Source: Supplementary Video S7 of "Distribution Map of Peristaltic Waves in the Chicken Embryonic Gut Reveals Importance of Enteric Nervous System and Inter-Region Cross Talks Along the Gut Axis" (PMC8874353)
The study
The authors dissect the gut, from duodenum to cloaca, out of chicken embryos, keep it uncut in warm culture medium (38.5°C) with needles pinning attached remnants, let it rest for 10 min, film it, and use kymographs to map where peristaltic waves (travelling local contractions) start and which way they go.

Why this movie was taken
It extends the description to the caeca, in birds a pair of long tubes protruding from the border between midgut and hindgut. Untreated guts at embryonic day 8 (E8) and day 12 (E12) are shown, with title cards such as "E8 Caeca"; the last frame is presumably E12. Images come from a stereomicroscope, with no fluorescent marker; the tissue looks pale on black. Two frames were taken per second; the printed clock is min:sec and playback is marked ×20. White arrows and words were added by the authors to mark wave direction. No scale bar is visible in the frames seen.

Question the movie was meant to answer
Do the caeca contract at each of these two ages, and if so, where do contractions begin and how do they travel?

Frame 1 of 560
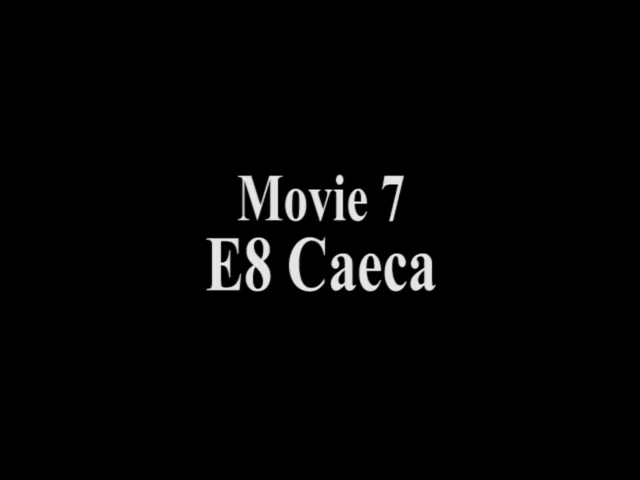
The chicken caeca are paired, blind-ended tubes that branch from the gut where midgut meets hindgut, so each has a closed tip and a base opening into the main tube. Their wall is an inner epithelium wrapped in mesenchyme, from which smooth muscle forms, and is colonised by neural crest cells that build the enteric nervous system. A travelling contraction arises when a group of muscle cells depolarises, calcium enters and drives actomyosin shortening, and the excitation passes to neighbours, probably through gap junctions. In other work on embryonic chick gut, early waves are largely myogenic, persisting when nerve activity is blocked; neurons and interstitial cells of Cajal contribute later. In the adult, caecal movements fill, mix and empty the pouches; in the embryo they have no meal to move, and may instead exercise or shape the wall.

The untreated, uncut gut lets the caeca reveal their own rhythm: whether they contract at E8 and E12, and whether waves start at the tip, the base or between, or enter from the adjoining gut.

This opening card only announces the E8 caeca. No tissue is visible yet, so whether they are active or quiet at this age remains open.

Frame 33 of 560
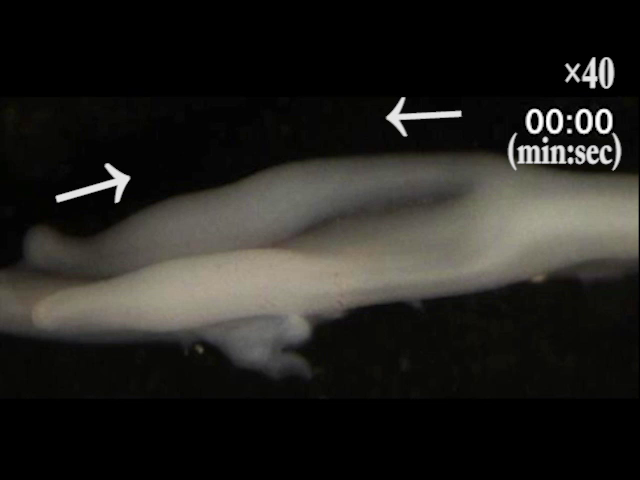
At E8 the two caeca are already elongated blind tubes, folded back alongside the gut with their tips apart and their bases merging into a single thicker tube. In chick the caeca point forward along the ileum, so the tube beneath the tips is probably midgut and the one continuing beyond the bases hindgut. Both caeca are swollen along mid-length, and the farther one has a narrow neck just behind its knobbed tip. That neck could be circular muscle already shortening, or simply the resting shape of a growing tip; only a constriction that moves or relaxes would tell them apart.

The clock reads 00:00, so no contraction has been shown yet. The authors' arrows point from tip to base and from base to tip, predicting waves from both ends. If so, the E8 caecal muscle would conduct either way, with direction set by where excitation begins rather than by a fixed polarity of the wall.

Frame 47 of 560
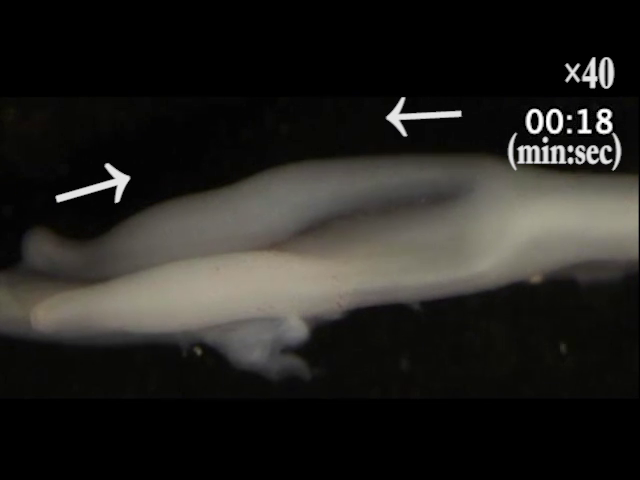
The E8 caeca carry no travelling contraction that can be made out in these first 18 s. Both caeca, their bases and the presumed hindgut sink slightly together over the first 10 to 15 s and then begin to rise again, while the tube at the junction keeps almost the same width. The sharpening crease where the bases join the gut therefore comes mainly from the segment being lowered and perhaps rolled a little, probably as contraction elsewhere in the pinned, uncut gut tugs on it. A circular muscle ring starting to shorten at the junction is not excluded, but so small a change in width gives it little support.

The mid-length swellings stay in place, and the neck behind the farther tip neither migrates nor opens. That persistence favours a resting shape for the neck, though a sustained contraction remains possible. A quiet spell this short would also fit muscle that fires only about once a minute, so the authors' two arrows are still untested. A wave would show as a dip that moves along a caecum against its otherwise steady outline.

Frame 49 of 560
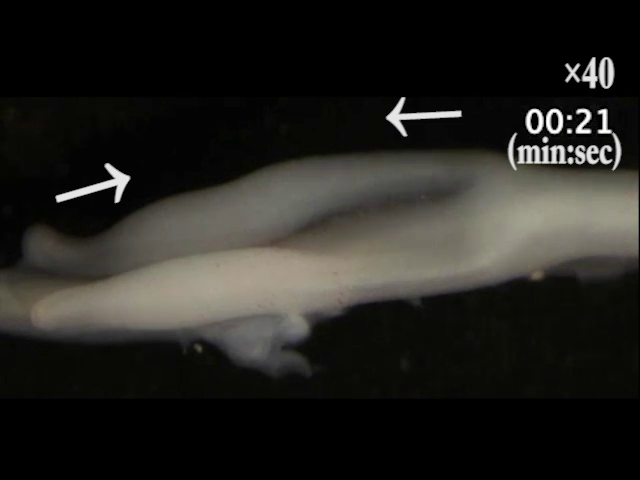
The caecal segment is being lifted by the rest of the pinned gut, and a weak contraction may be starting where the caecal bases meet the hindgut. Over about 3 s both caeca, their bases and the attached tissue rise together, which is carrying rather than squeezing. The lower edge at the bases rises about three times as far as the hindgut's upper edge, however, so the tube there narrows by roughly two parts in a hundred. Circular muscle beginning to shorten would do this, and so would a slight roll. In other work on chick gut the circular layer differentiates well before the longitudinal one (PMC12680748), so at E8 it is the likelier source of force.

The softening of the fold fits the lift and says little about direction. Neither caecum yet shows a travelling constriction, and the neck behind the farther tip stays fixed, so waves from tip or base remain unproven over this brief interval.

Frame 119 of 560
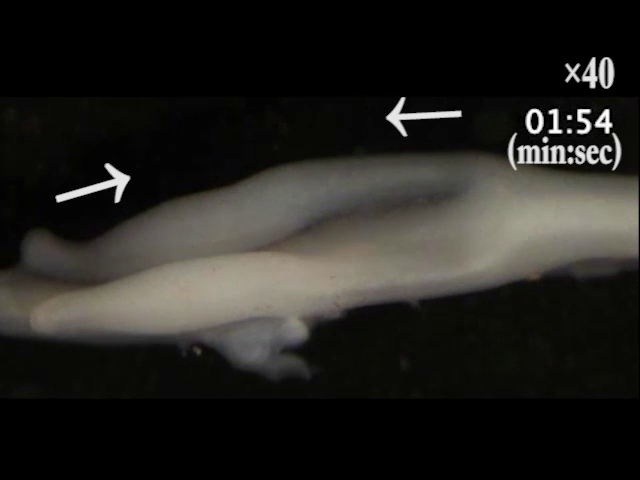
The farther E8 caecum is peristalsing from both ends at once. A shallow dip leaves its basal half at about 00:24, another leaves the neck behind its tip at about 00:27, and the two travel toward each other and meet around 00:56 on the tipward half, where both disappear. Circular muscle is probably passing excitation from cell to cell in each direction, and the waves cancel because each runs into muscle that the other has just left refractory. In other work on embryonic chick gut, opposing waves likewise annihilate when they meet (PMC5319669). A second dip starts from the base just as the first pair dies, and a second one leaves the tip end at about 01:40; they are still apart at 01:54. The dips deepen the outline by only about one fiftieth of the visible width, so the muscle is working but weakly.

Other segments keep their own beats. In the hindgut, waves appear to run away from the caeca at about 00:20 to 00:50 and again from about 01:23. A clear wave on the presumed ileum travels away from the junction between about 01:13 and 01:53. The knobbed tip and its neck persist, so that neck is probably a resting shape. Any wave in the nearer caecum is too faint here to be sure of.

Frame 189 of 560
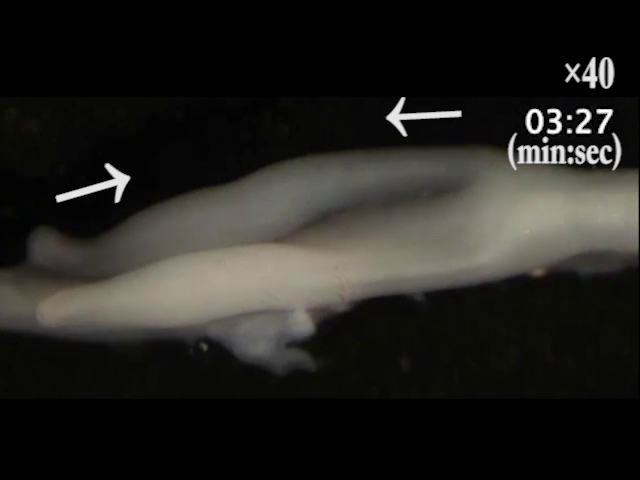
The farther caecum completes its second pair of waves and begins a third. The dips from tip and base meet on the tipward half at about 02:12 and vanish, about 76 s after the first meeting. The wall is then quiet until a new dip leaves the tip end at about 03:05. By 03:21 an opposing dip is approaching from mid-caecum, though its start nearer the base cannot be traced. The regular interval suggests that muscle near each end fires with its own rhythm and that coupled muscle between them conducts in whichever direction it is excited.

The nearer caecum is active too. A fainter dip travels along its tipward half from tip toward base between about 02:07 and 03:03, and another starts at about 03:16. These are later than the corresponding tip waves of the farther caecum, so the pair is not firing in step.

An intermittent contraction also runs along the hindgut away from the caeca at about 02:20 to 02:47, and one moving toward the caeca begins around 03:16. The change in the fold at the bases over the same period is mostly the whole segment being tugged: by 03:27 the tips, hindgut and attached tissue have been lifted together. The farther tip's neck and the mid-length step stay put and are resting shape.

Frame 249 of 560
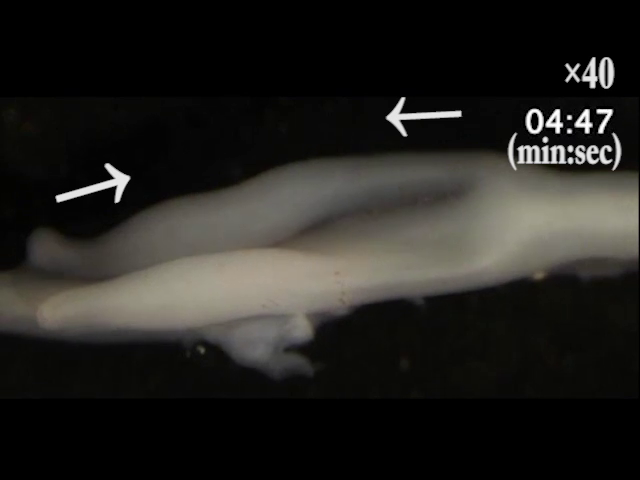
The waist now forming in the farther caecum is the place where two contractions are about to meet. After the third pair dies out together at about 03:37, a dip leaves the basal half at about 03:57 and another leaves the tip end at about 04:05. They close on each other steadily, and by 04:47 only a short stretch of tipward wall separates them, which gives the appearance of one shallow waist. The dip from the base has covered more of the tube, so the meeting point lies nearer the tip. Both directions marked by the authors are therefore present in one caecum, with direction set by where excitation starts rather than by a fixed polarity of the wall.

The nearer caecum carries faint tip-to-base dips on its tipward half, one until about 03:50 and another from about 04:32. They trail those of the farther caecum, as separate pacemakers would allow.

The caecal bases and hindgut sink together by 03:54, taking the speck on the underside with them. That is probably passive tugging by the pinned gut, since the caecal dips move along the wall while this shift moves the whole segment.

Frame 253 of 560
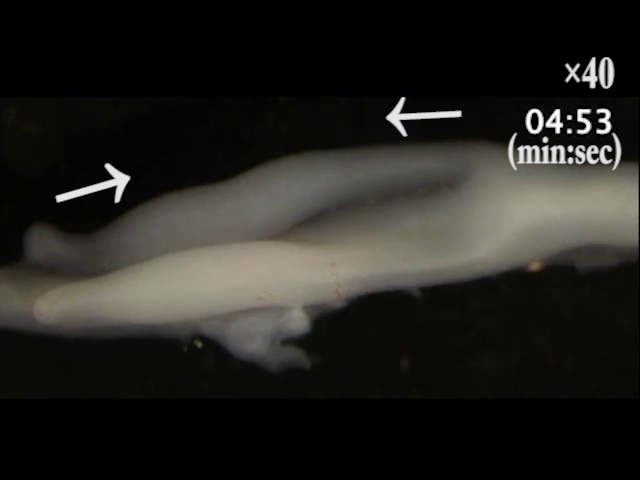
The two contractions in the farther caecum meet and begin to cancel. The dip from the base creeps a little farther tipward over the first few seconds, reaches the spot where the dip from the tip has arrived at about 04:50, and goes no further as a separate dip. Muscle on each side has only just fired and is probably refractory, so neither wave can pass through the other. The tipward slide seen here is thus the last part of a base-to-tip wave that has crossed more than half of the caecum.

The bases, hindgut and underside speck rise together quickly, with the tips rising less. That is probably passive, with contraction elsewhere in the pinned gut pulling on this segment. The nearer caecum keeps almost the same outline because its own faint dip is shallower still, and 6 s is too short to follow it. The farther tip's neck keeps its shape.

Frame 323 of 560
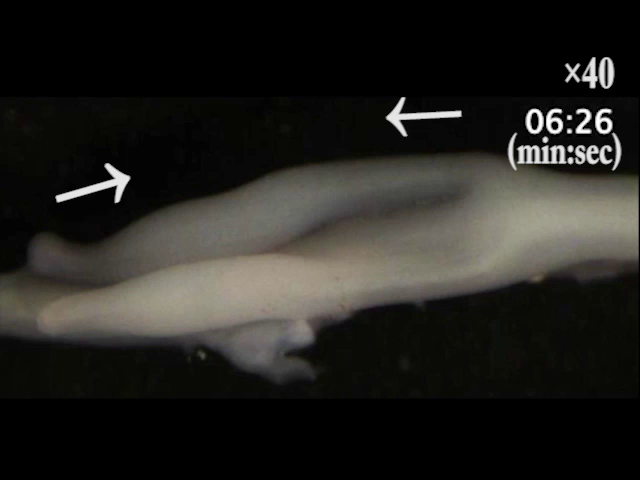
The farther caecum fires another full pair of waves while the whole segment is rocked by the rest of the gut. The merged dip from the last meeting has relaxed by about 05:05. A new dip then leaves the tip end, and one sets out from the basal half at about 05:29. They converge, meet on the tipward half at about 06:00 and fade over the next 10 s or so. Counted over the record, meetings come 70 to 85 s apart, so the caecal muscle has a fairly steady rhythm of its own. The waist seen at separate moments is not one lasting constriction: the resting contour has a step there, and passing dips deepen it in turn.

The nearer caecum shows a faint tip-to-base dip around 06:10, again later than its neighbour.

Both tips, the bases, the hindgut and the underside speck rise together between about 05:40 and 06:00 and sink by 06:10 to 06:26. Muscle contracting elsewhere in the pinned, uncut tube is probably pulling and releasing this segment, although drift of the medium could add to it. The cleft between the caeca looks deeper when the gut is high, which suggests a slight roll.

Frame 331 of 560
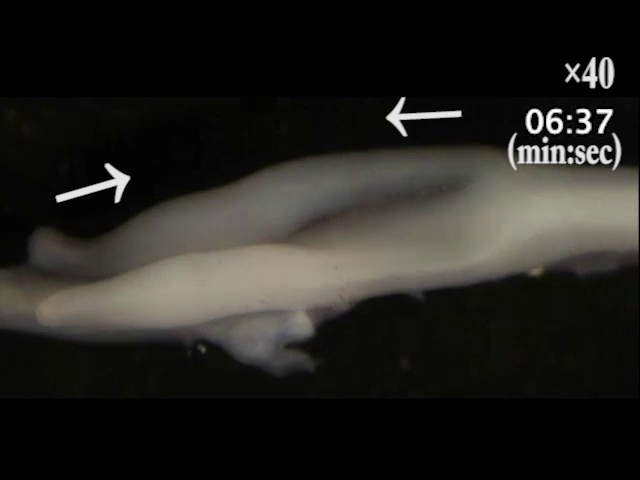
The caecal segment is probably being pulled back up by the rest of the pinned gut, continuing the slow rocking. Over 11 s both caeca, their bases, the hindgut and the underside speck rise together, while the hindgut's upper edge and the speck move by nearly the same amount. The tube is therefore carried rather than squeezed, and circular muscle in this part of the hindgut shows no clear shortening. The broader shading along its underside could come from a slight roll, as could the deeper-looking cleft between the caeca, which again accompanies the raised position.

The farther caecum is between waves: its last pair met at about 06:00, and no new dip has yet left the tip end. The step on its tipward half is resting contour, and its slightly sharper look at 06:37 can be explained by the lift and roll. Pauses like this are expected from muscle that fires about once every 75 s.

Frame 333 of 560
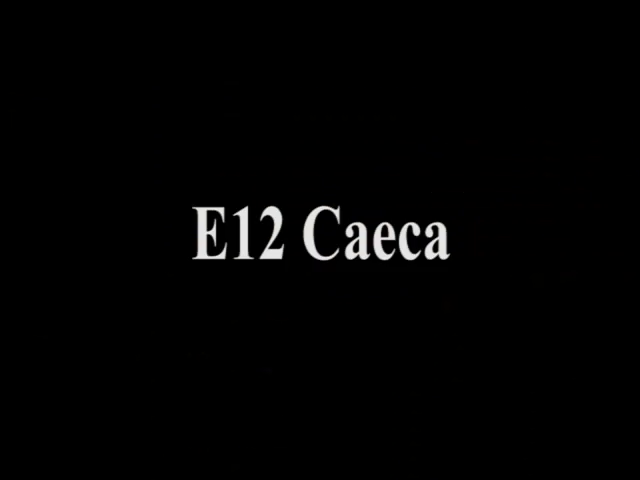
The E8 record closes at 06:38 with the caeca between waves. Over it, the farther caecum carried five pairs of shallow contractions, one from near the tip and one from the basal half, which met on the tipward half every 70 to 85 s and cancelled. That agrees with both of the authors' arrows. The nearer caecum carried fainter waves from tip toward base. The tugging by the rest of the gut was larger than the waves and moved the segment without squeezing it.

Waves this weak fit young muscle. In other work, smooth muscle actin reaches the chick caecal tips only at about E8.5 (PMC12680748), and caecal motion was not detected before E9 (PMC5319669).

The card now announces E12, with no tissue yet visible. By E12.5 a longitudinal layer is clear in the chick colon but barely visible in the small intestine (PMC12680748), and neural crest cells have reached the distal hindgut by E8 (PMC10650322). Blocking nerve firing changes nothing at E7 or E9 (PMC5319669), so E12 caeca may also run on a muscle-generated rhythm, with stronger contractions, but that age is less directly tested.

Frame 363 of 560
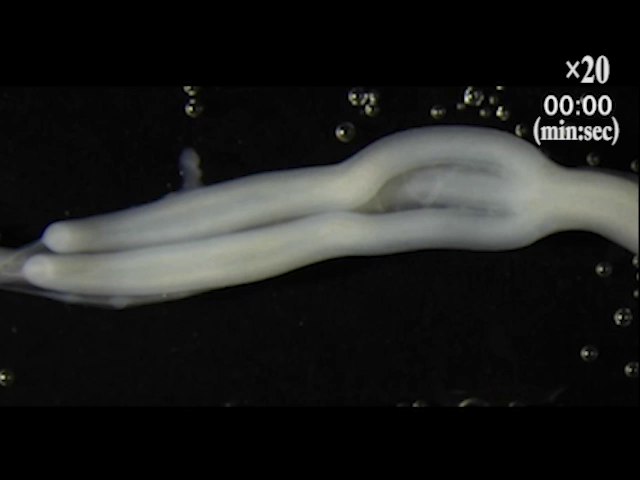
By E12 the caeca have become long, slender, nearly parallel tubes with rounded blind tips, and their basal parts bow apart before joining a single tube, presumably the hindgut. Compared with the E8 pair, they look longer for their width and lack the marked mid-length swellings, which fits continued elongation of epithelium and surrounding mesenchyme together, although without a scale bar actual growth cannot be measured. The paler, blurred tube between the bases is probably the ileum, with thin mesentery beside it. Membrane also tethers the tips, so they may be tugged passively.

Each caecum changes contour slightly where the bowed basal part meets the straighter distal part. This could be a resting boundary between regions or a ring of muscle already shortened. The clock reads 00:00, so contraction at E12 is still unshown. These straighter walls should make a travelling narrowing easier to recognise than at E8, and comparing the two caeca will show whether each keeps its own rhythm.

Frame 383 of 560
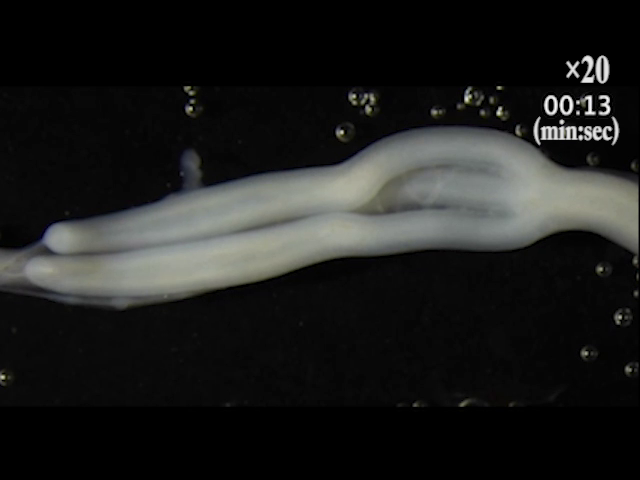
The E12 caeca are essentially quiet over these first 13 s, with neither tube showing a ring of narrowing that moves along it. The bowed basal parts, the straighter distal parts and the slight contour change between them stay in place. The hindgut just beyond the bases also keeps nearly the same width, so no contraction is clearly entering the caeca from the gut.

Both blind tips draw very slightly toward the bases. Weak longitudinal shortening could do this, but a small pull through the tethering membrane or from the rest of the pinned gut is at least as likely, and the shift is barely measurable.

The contour change where base meets distal part now looks more like a resting boundary between regions, although steady muscle tone would also hold it there. A quiet spell this short is compatible with muscle that fires intermittently and rests between waves, so it does not show that E12 caeca are inactive. It does give a relaxed-looking baseline for judging a later contraction.

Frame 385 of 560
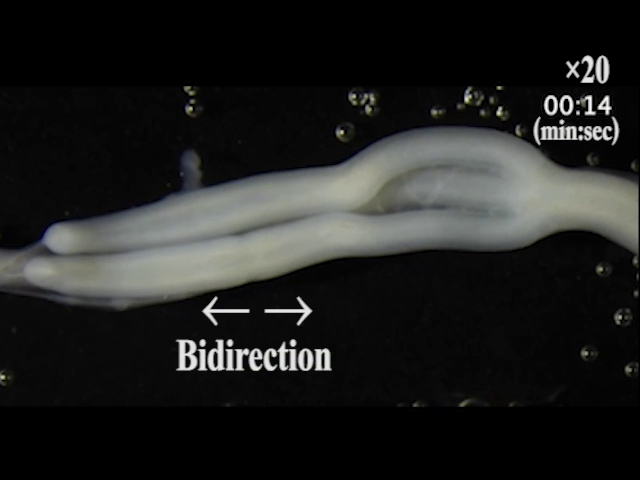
The nearer E12 caecum has begun to contract midway along its straighter distal part, far from both the blind tip and the base. Its wall is smooth at 00:13, and by 00:14 a shallow notch has appeared on both edges at the same level. Paired notches point to a ring of circular muscle shortening, since tugging or rolling would shift the tube without pinching it, and the tips, bases and hindgut hold still.

The onset within about a second suggests that the ring's muscle cells fire almost together, probably through electrical coupling and calcium entry. Excitation therefore seems to arise within the caecal wall itself rather than arriving from the hindgut. The farther caecum shows no matching notch, so the two need not fire in step.

The authors' "Bidirection" label predicts spread toward both tip and base, as coupled muscle without fixed polarity would allow. That spread is not yet visible; the notch would have to split into two separating rings.

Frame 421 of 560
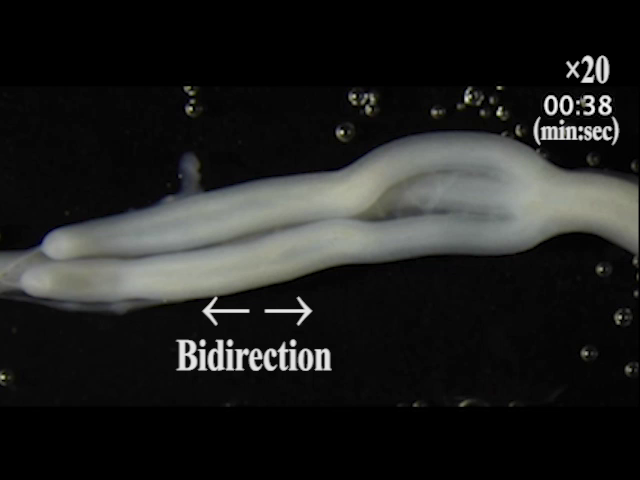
The nearer E12 caecum fires twice from the same place, and each contraction splits into two rings moving apart, the result expected if muscle excited in mid-wall passes the signal both ways. After the first onset, by 00:18 one notch lies tipward of the original site and another baseward. The tipward notch keeps going toward the blind end, while the baseward one fades within about 5 s, before reaching the boundary with the basal part. The hindgut's width stays constant, so nothing visible enters from the gut.

At about 00:22, some 8 s after the first, a new notch appears at the same mid-wall site and splits in turn. Its baseward ring is sharp at 00:26 and again fades short of the boundary; its tipward ring follows the first toward the tip. The wall therefore recovers from one contraction and fires again within 8 s. By 00:38 the midsection is smooth and the second tipward front is close to the tip.

The segment behind the blind tip has become more translucent, and the tip has edged outward. Tipward squeezing has probably pushed luminal fluid into the dead end, stretching the wall. The farther caecum shows no ring, so the pair is not firing in step.

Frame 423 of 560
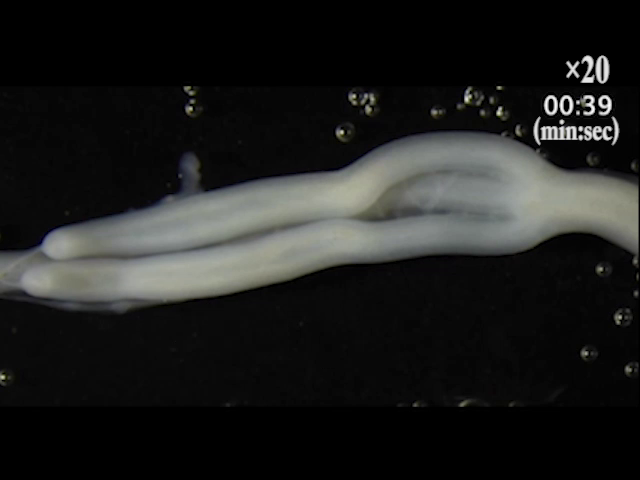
The nearer E12 caecum is coming to rest after its second contraction. Over this second its midsection stays smooth, with no notch on either edge, but the last tipward front has only just reached the segment behind the tip, where opaque wall still meets translucent wall at a fairly sharp edge. The farther caecum, the bases and the hindgut hold their outlines. The authors' "Bidirection" label disappears here, but that ends their annotation of the episode and does not mark a new change in the tissue.

The segment behind the nearer blind tip remains translucent. If fluid was squeezed there by the two fronts, it has not yet drained back. A lasting difference in wall thickness would look the same, so a later clearing of this segment would help to decide.

The smooth midsection suggests that its muscle has repolarised and lowered its calcium, which would leave it ready to fire again. The two firings 8 s apart show that this recovery can be quick, but one second of rest cannot show how long the caecum normally pauses.

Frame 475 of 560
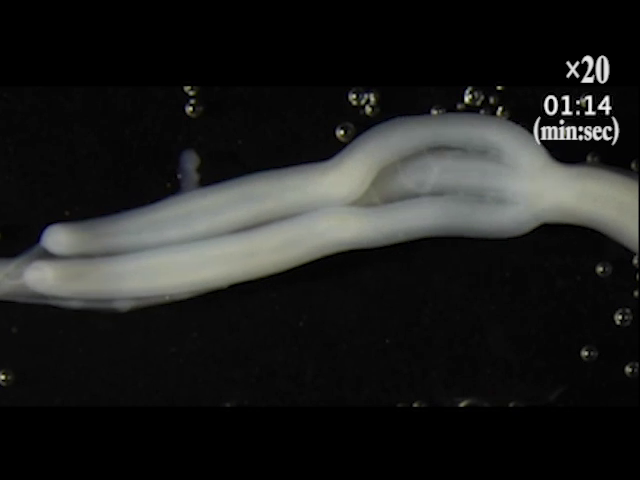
The E12 caeca rest for about 32 s, and then activity starts around their bases. From about 01:11 the bases and adjoining hindgut swing upward within 2 to 3 s, rising far more than the tethered tips. Most of this is carrying and bending, probably because muscle shortens elsewhere in the uncut gut, perhaps in the ileum, which shifts between the bases.

The farther caecum's base is probably contracting as well. Its tube narrows slightly close to the junction at about 01:12, and the narrowing lies a little farther from the junction by 01:14, as a ring leaving the junction would do. At 01:14 the hindgut also begins to pinch right beside the bases: both edges draw in, and its width drops by about 7% from the resting value after a brief widening. Circular muscle at the junction is therefore firing, and the farther base appears to lead the hindgut rather than follow it. Some roll may contribute to the farther base's change. The nearer base keeps its width so far.

The translucent segment behind the nearer blind tip regains most of its opacity during the quiet spell, well before the lift. This supports displaced luminal fluid draining back rather than a fixed difference in wall thickness. The pause is longer than the earlier 8 s interval, so firing is intermittent.

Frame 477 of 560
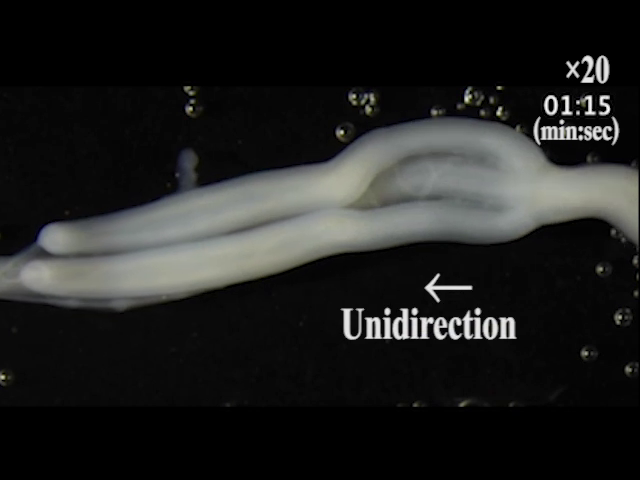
The hindgut beside the E12 caecal bases is contracting, and the contraction is spreading along it away from the caeca. Over this second the tube next to the junction becomes about 15% narrower than at rest, and farther along it also thins by nearly 10%. Two edges drawing together mean circular muscle shortening, which carrying or a simple roll would not produce so strongly. Calcium entry and electrical coupling would let the ring advance this quickly.

The junction narrowed before the more distant hindgut did, and the farther caecal base already seemed to be narrowing beforehand. Excitation therefore probably starts at the caecal base or junction and runs outward, rather than arriving from farther down the hindgut. The blurred ileum wall between the bases cannot be followed well enough to exclude it as the trigger.

The bases have stopped rising and sink a little as both tips edge outward, so the segment is being pushed or let back toward the tips. The nearer base bends slightly more but keeps its width. The authors' "Unidirection" arrow predicts a base-to-tip wave; if the same excitation spreads into the nearer caecum, a pinch should appear at its base and then move tipward.

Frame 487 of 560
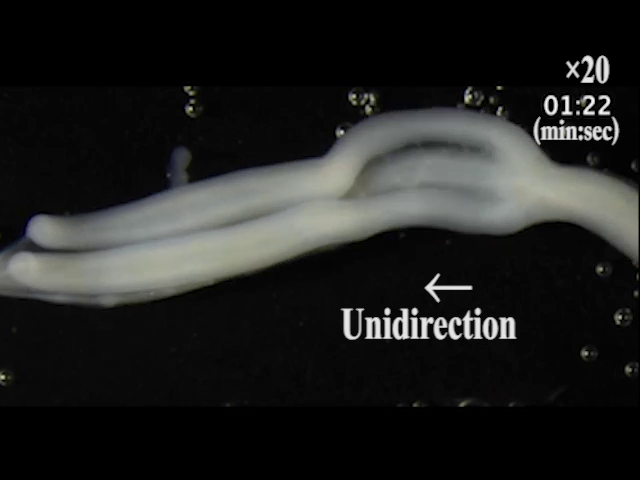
The nearer caecum's base is carrying a base-to-tip contraction that can be traced back to the junction. Its tube narrows close to the junction at about 01:17, loses roughly a quarter of its width a little farther along at 01:19, and is pinched farther tipward again by 01:21, recovering behind. Circular muscle shortening ahead while muscle behind relaxes explains this better than bending, although the base also arches upward. The first ring in the hindgut had begun at the same junction a few seconds earlier and has run away from the caeca, passing out of view down the hindgut by about 01:20. One firing site at the junction would therefore feed a wave outward along both tubes, so "unidirectional" describes the caecum but not the site of origin.

The farther caecum sharpens its angle where basal part meets distal part, where its own base-to-tip contraction is probably arriving. Both tips move outward while the junction hardly shifts along the gut. The caeca are therefore being stretched or straightened, either by ileum and membrane pulling on the tips or by circular squeezing that lengthens them. The ileum separates further from the farther caecum, which favours some pulling or roll.

